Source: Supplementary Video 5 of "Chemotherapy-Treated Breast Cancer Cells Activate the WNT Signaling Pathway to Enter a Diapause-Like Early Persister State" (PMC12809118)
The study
The authors treat triple-negative breast cancer cells with chemotherapy (docetaxel or carboplatin) and ask how WNT signalling behaves in the cells that survive early treatment.

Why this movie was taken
It belongs to a live-imaging set in which single cells were followed without drug, with docetaxel or with carboplatin; this is one of two carboplatin videos. The cells are human MDA-MB-231 carrying a stable TOP-GFP reporter (7xTcf-eGFP): green reports WNT/β-catenin transcriptional activity, and GFP-positive cells are scored as WNT-high. The grey image is transmitted light and shows all cells. Carboplatin was used at about its 72 h IC50 in this study; the exact dose for this video is not given. Single field at the start and end, 1.75 x 1.29 mm; scale bar 400 µm. The printed clock runs from 0 to 2 days; the paper describes tracking every 2 h for 60 h. Many frames are repeats, so playback may pause; any added zooms or marks are not described.

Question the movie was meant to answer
Under carboplatin, how does the reporter signal of individual cells behave over time, and what was the starting state of cells that are green later?

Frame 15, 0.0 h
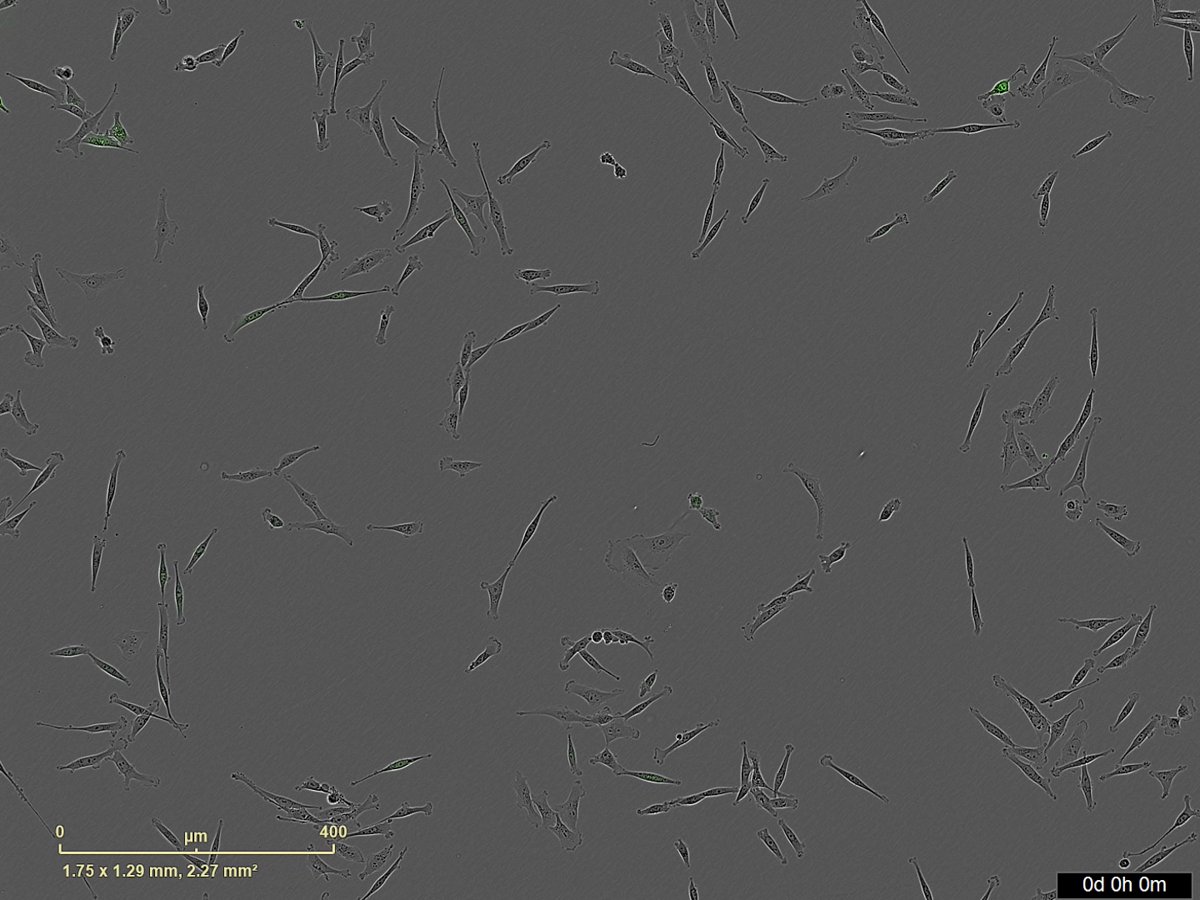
These are human MDA-MB-231 cells, a mesenchymal triple-negative breast cancer line, spread sparsely as spindle-shaped, mostly separate cells with room to migrate and divide. In each cell, a destruction complex normally keeps β-catenin low. When WNT signalling inhibits that complex, β-catenin accumulates, enters the nucleus and joins TCF/LEF factors on DNA, here on seven Tcf sites driving eGFP. The reporter therefore reads transcriptional output, with a lag: GFP must be made and fold before a cell lights up, and because eGFP is generally stable, it can outlast the signal that induced it.

Carboplatin crosslinks DNA, stalling replication and triggering checkpoint arrest or death over hours to days. The experiment asks whether cells that are WNT-high later were high from the start, or switched on under drug; only following single cells can separate selection from induction.

At time zero the population is already heterogeneous. Most cells show no detectable GFP, while a small minority, roughly a dozen, range from faint to bright, often beside negative neighbours, so WNT output differs between cells sharing the same medium. Some positive cells sit in pairs, possibly sisters. Most cells are spread and attached; the few compact, rounded ones could be dividing, loosely attached or dying, which one frame cannot distinguish.

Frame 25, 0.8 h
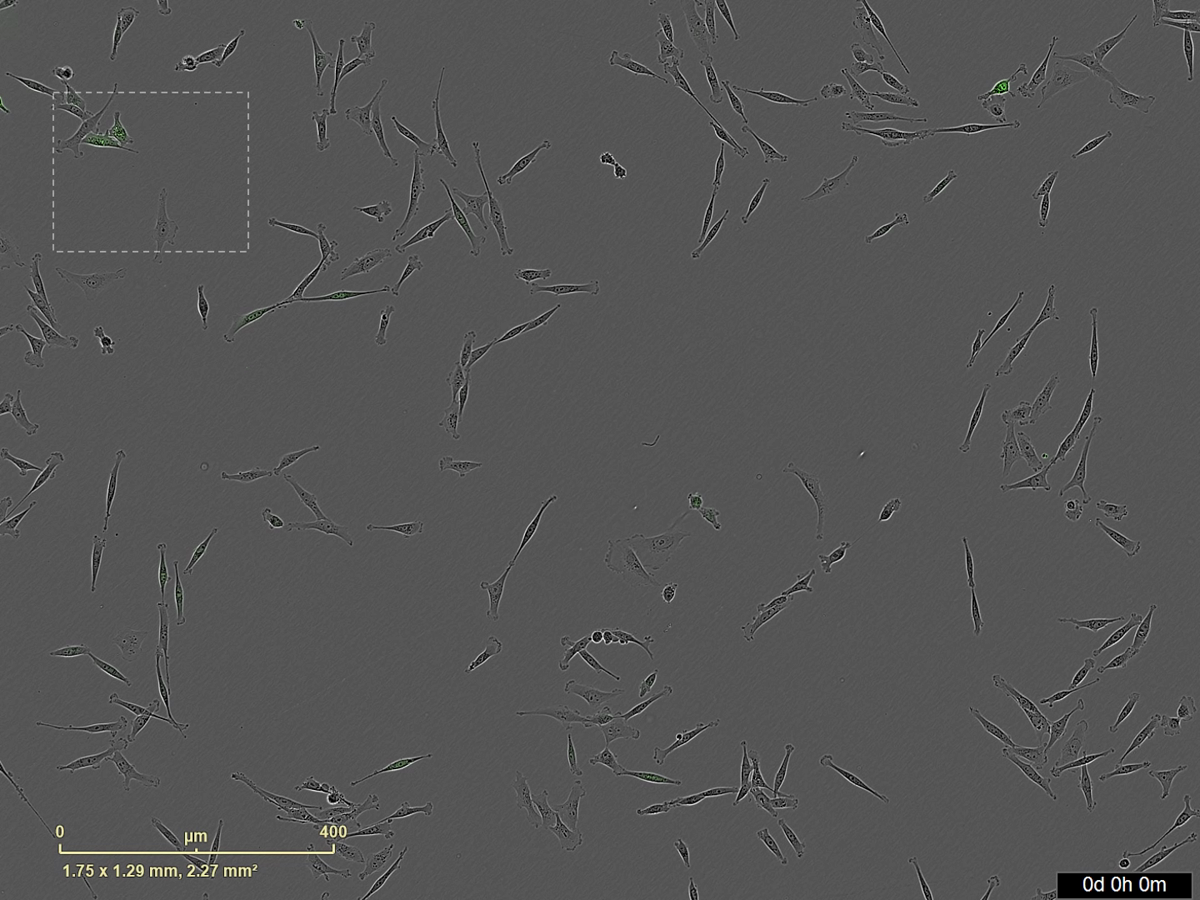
The cells have not changed: the printed clock still reads zero and every cell keeps its position, shape and reporter level, so this is the same moment held on screen and says nothing yet about the response to carboplatin.

The authors have now outlined one neighbourhood, probably to follow it. It holds both starting states: two adjoining cells with strong TOP-GFP signal, which had therefore already activated TCF-driven transcription before this first image, and cells without detectable GFP, including one touching the bright pair and a thinly spread, isolated one further off. If GFP appears later in a cell that begins negative, that would support switching on under drug; if only the bright pair and their descendants are positive, that would favour persistence or inheritance. A negative cell here is only below detection, since β-catenin could already be active before enough GFP has matured.

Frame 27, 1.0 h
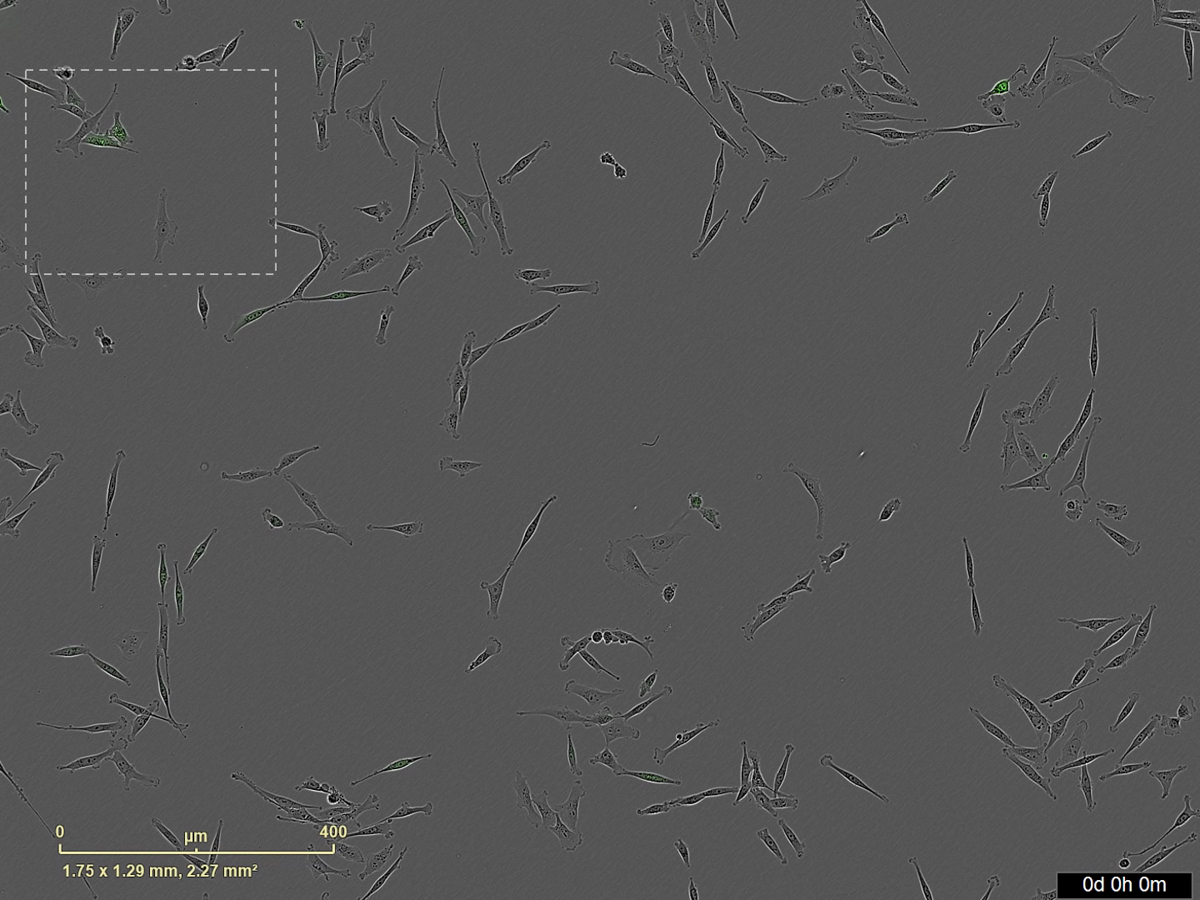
The cells are still at the starting moment: the printed clock reads zero, and each cell keeps its outline, contacts and TOP-GFP level, so there is no migration, division, death or reporter switching to attribute to carboplatin yet. Only the authors' outline has widened, and it now takes in the whole of the thinly spread, GFP-negative cell and more of the cells beside the bright pair.

The held image does show that the starting state is graded. The outlined pair is strongly positive, while two elongated cells further along, joined to a GFP-negative neighbour, carry a weaker signal. Those dimmer cells may have had weaker or more recent TCF-driven transcription, or may be retaining GFP from an earlier episode; one time point cannot separate these. Because the reporter makes free eGFP, its position within a cell does not show where β-catenin is; only its amount is informative.

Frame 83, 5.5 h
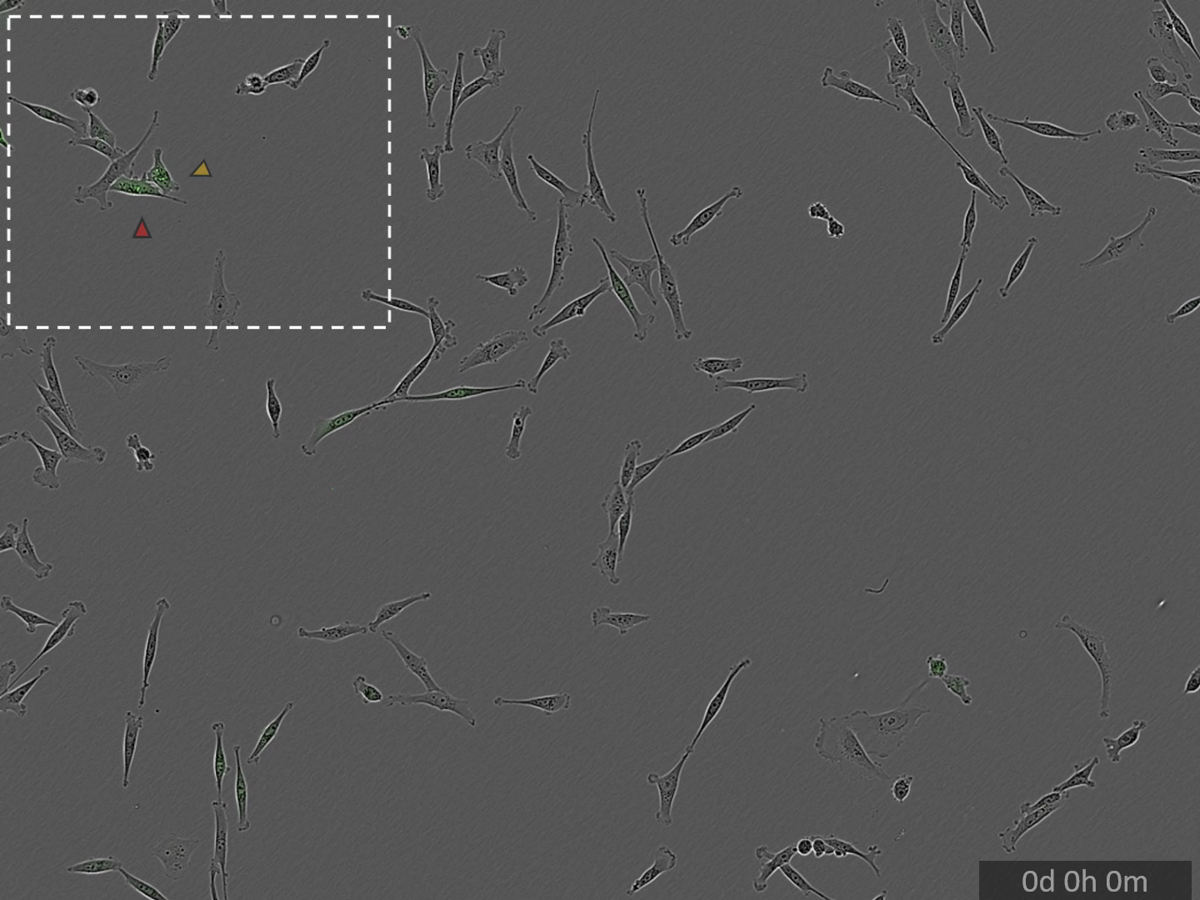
The cells are still at the start of the experiment: the clock reads zero, and the larger appearance of every cell comes from the view zooming in, not from growth or spreading. No cell has moved, divided, died or changed its TOP-GFP level, so there is still no carboplatin response to read.

What is new is which cells are to be followed. The arrowheads single out the two adjoining strongly positive cells, one lying elongated and the other more compact and upright against it. Both were therefore WNT-high from the outset, so this pair can show whether an existing WNT-high state persists, fades or passes to daughters under drug, but not whether a negative cell switches on. They may be sisters sharing an inherited reporter level, though contact alone does not prove it.

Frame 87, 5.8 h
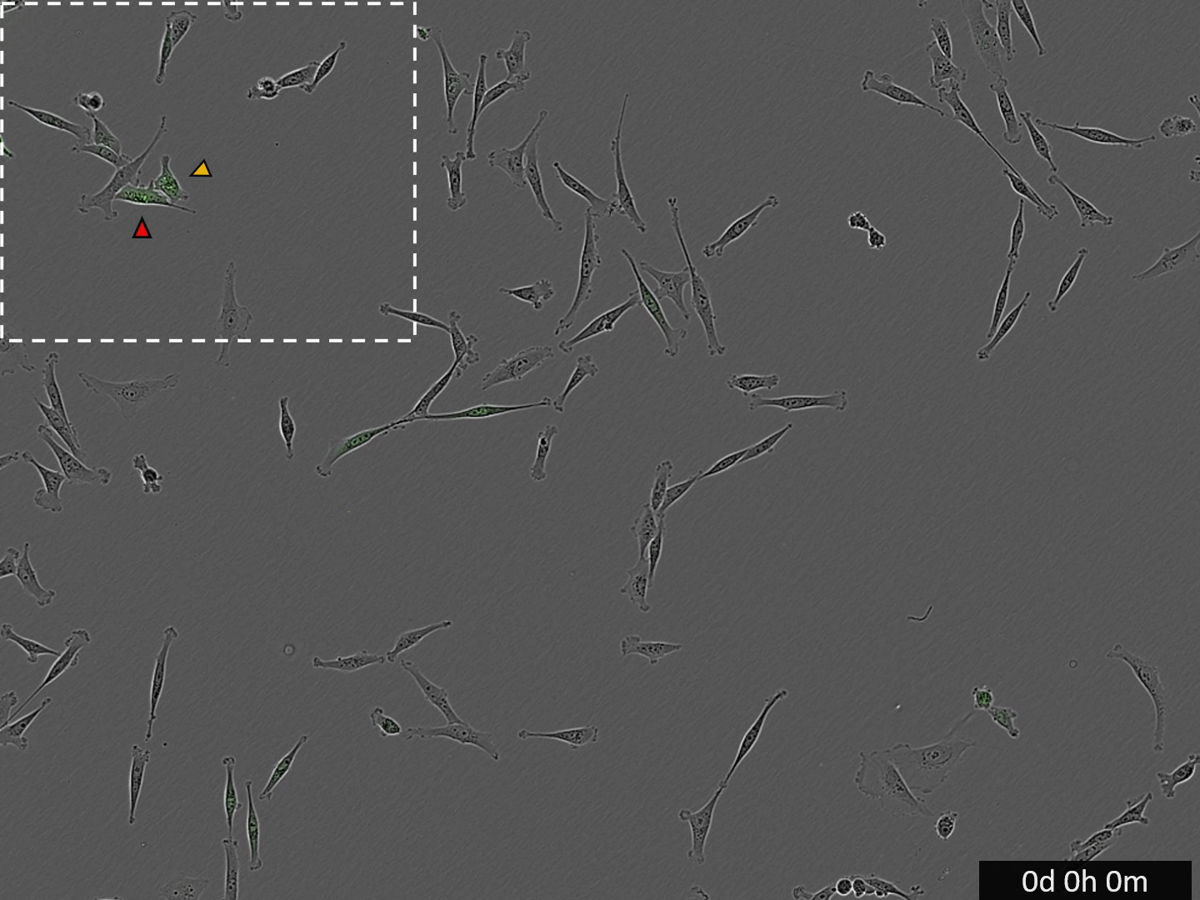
The cells are still at time zero by the printed clock. They only look larger because the view keeps zooming in, and none has moved, divided, died or changed its TOP-GFP level, so this interval still shows nothing of the response to carboplatin.

The closer view does refine the starting state around the marked pair. The broad cell pressed against them has no detectable GFP, yet two smaller cells on its far side seem to carry a faint signal close to background. WNT output therefore does not simply follow contact: a cell touching two strong responders stays below detection. That suggests differences within each cell, such as receptor levels, β-catenin turnover or recent division history, though a low-output neighbour could also be newly activated and not yet have matured GFP. The faint cells are the ones in which a later rise would be hardest to call true switching on, because they may not begin fully negative.

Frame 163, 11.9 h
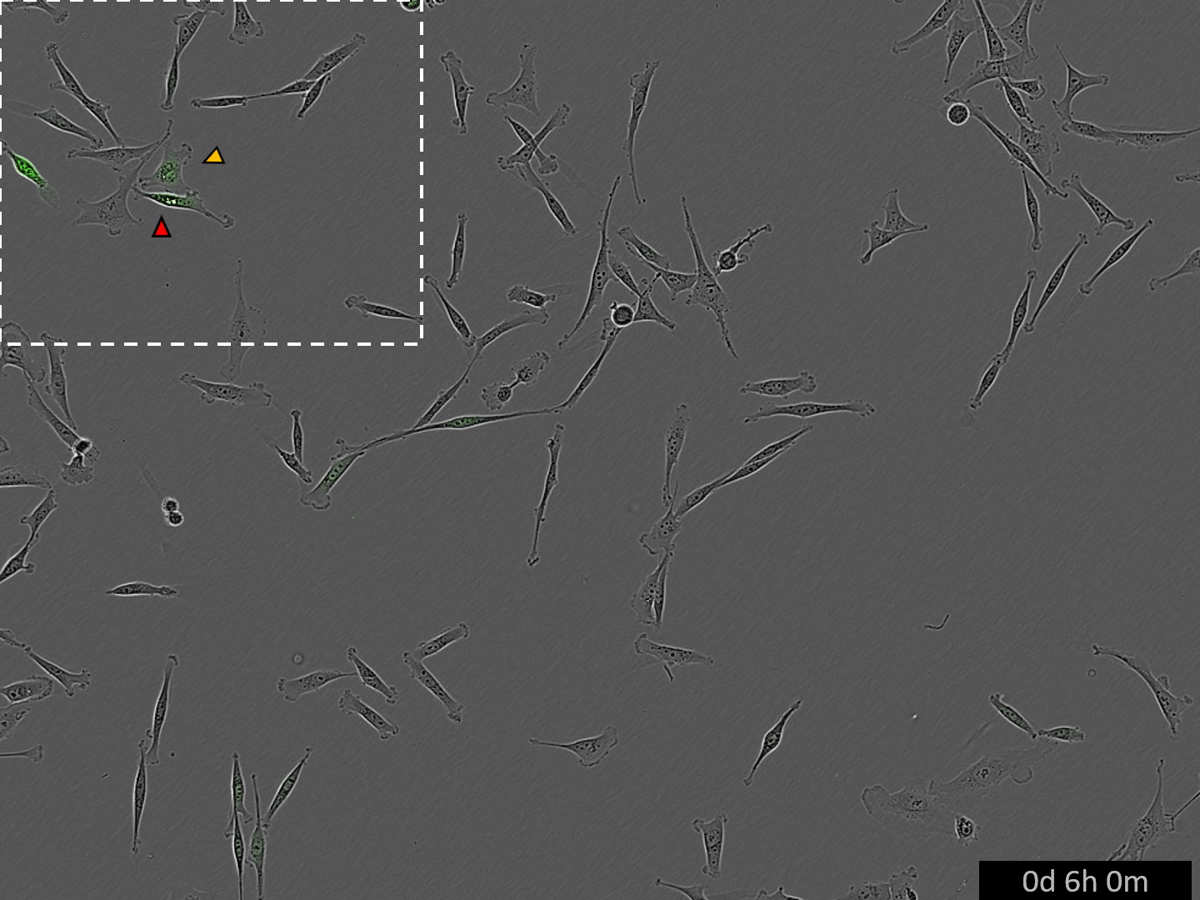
The cells are now migrating and still dividing, so carboplatin has not yet stopped the cycle in these first 6 h. Below the tracked pair, one spindle cell rounds into a doublet by 4 h and its two daughters have spread by 6 h; a second has become a doublet by 6 h. A doublet present at time zero has also flattened into two cells, which fits completed mitosis rather than death. Carboplatin forms crosslinks slowly, and cells already past S phase can probably divide before replication stalls.

Both marked cells stay TOP-GFP positive without dividing. The elongated one remains bright, whereas its neighbour spreads and looks dimmer. Thinning of the cell could explain this, as could reduced TCF-driven transcription; a compact positive cell elsewhere also dims as it elongates. The bright cell migrating into the outlined area was already positive at the field's edge at time zero, so it is not newly switched on. No clearly negative cell has turned positive yet.

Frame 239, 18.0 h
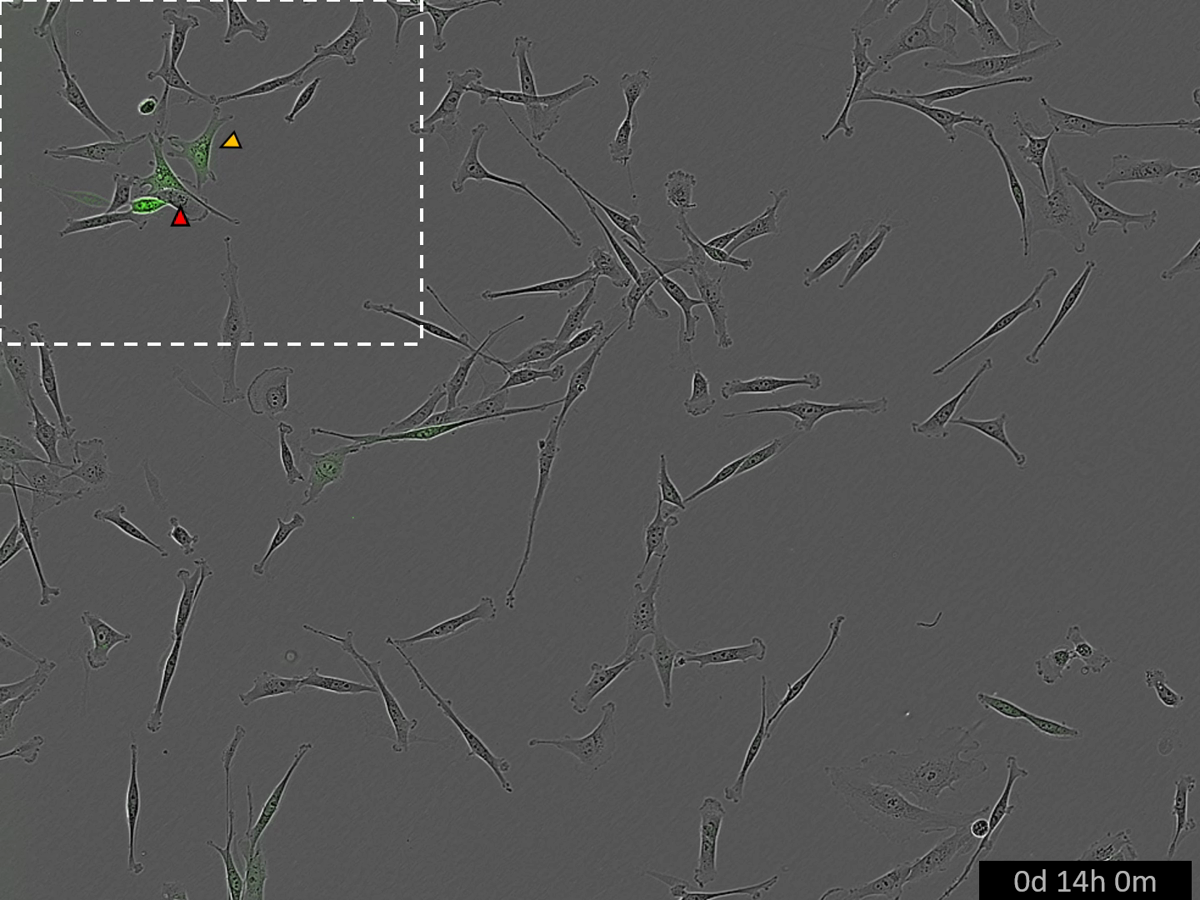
The cells are still cycling 14 h into carboplatin. A cell rounded at 12 h has become two spreading daughters by 14 h, and doublets in the central cluster have flattened, so any arrest is still incomplete.

Both marked cells remain TOP-GFP positive without dividing, and neither is switching WNT output off. The first loses its compact look as it spreads into a triangle with a long tail, and the second also broadens, yet their mean brightness holds, so the total signal of the pair roughly doubles between 6 and 14 h. Spreading alone should dim a cell, so this points to GFP still being made. The bright migrant has crawled in, with a very weakly positive elongated companion beside it, and now touches the first cell, so this positive cluster grew by migration.

A rounded GFP-positive cell now lies above the pair. Rounding could have concentrated a faint signal, so it is not proof of switching. Two adjoining spindle cells elsewhere, at or below detection up to 10 h, now look weakly positive while keeping their spindle shape. Compaction does not explain that gain, so they are the best candidates so far for a genuine rise, if it persists.

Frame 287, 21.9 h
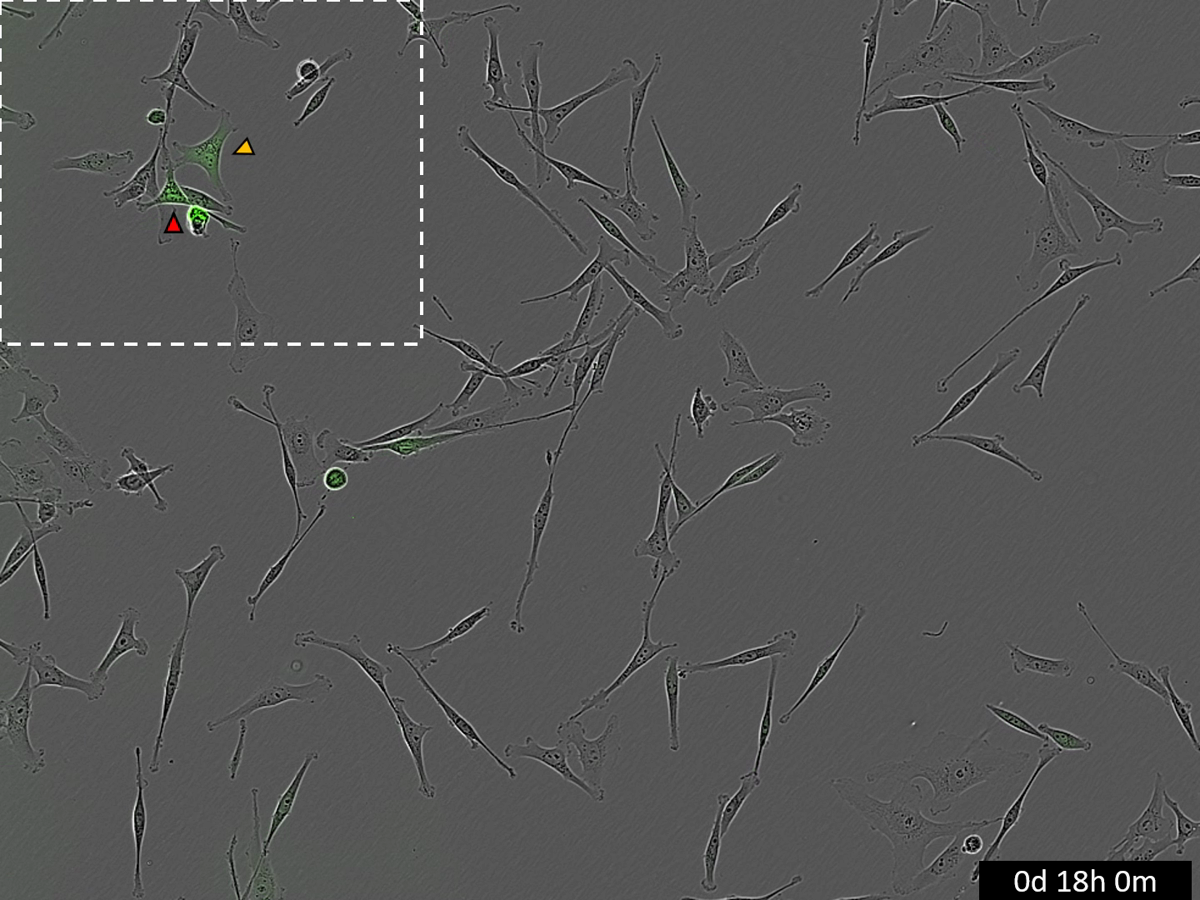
The cells are still migrating, and some still complete division 18 h into carboplatin. The two small, rounded, paired cells seen at 14 h have given way to spread, separate cells by 18 h, as after mitosis. Both marked cells stay TOP-GFP positive and undivided, with no fading.

The bright migrant has crawled past the first marked cell and met a GFP-negative cell that had rounded by 16 h. By 18 h the migrant is compact and overlaps it, so I cannot tell contact from rounding of the migrant itself. The migrant's weakly positive companion is no longer behind it; a similar weak cell now lies between the two marked cells, so it has probably slipped past, though crowding hides the path.

Away from the pair, a spread, already positive cell rounds into a bright sphere between 16 and 18 h. Its existing GFP is packed into a thicker body, so the brightening needs no new transcription; a dark bar across it suggests a metaphase plate, so mitotic entry is likely. The rounded positive cell above the pair has stayed round for about 6 h, longer than an ordinary mitosis, which favours arrest, detachment or death.

The two weakly positive spindle cells have kept their shape and their combined signal has about doubled since 14 h. Their TCF-driven transcription has probably risen under drug, from a start below detection.

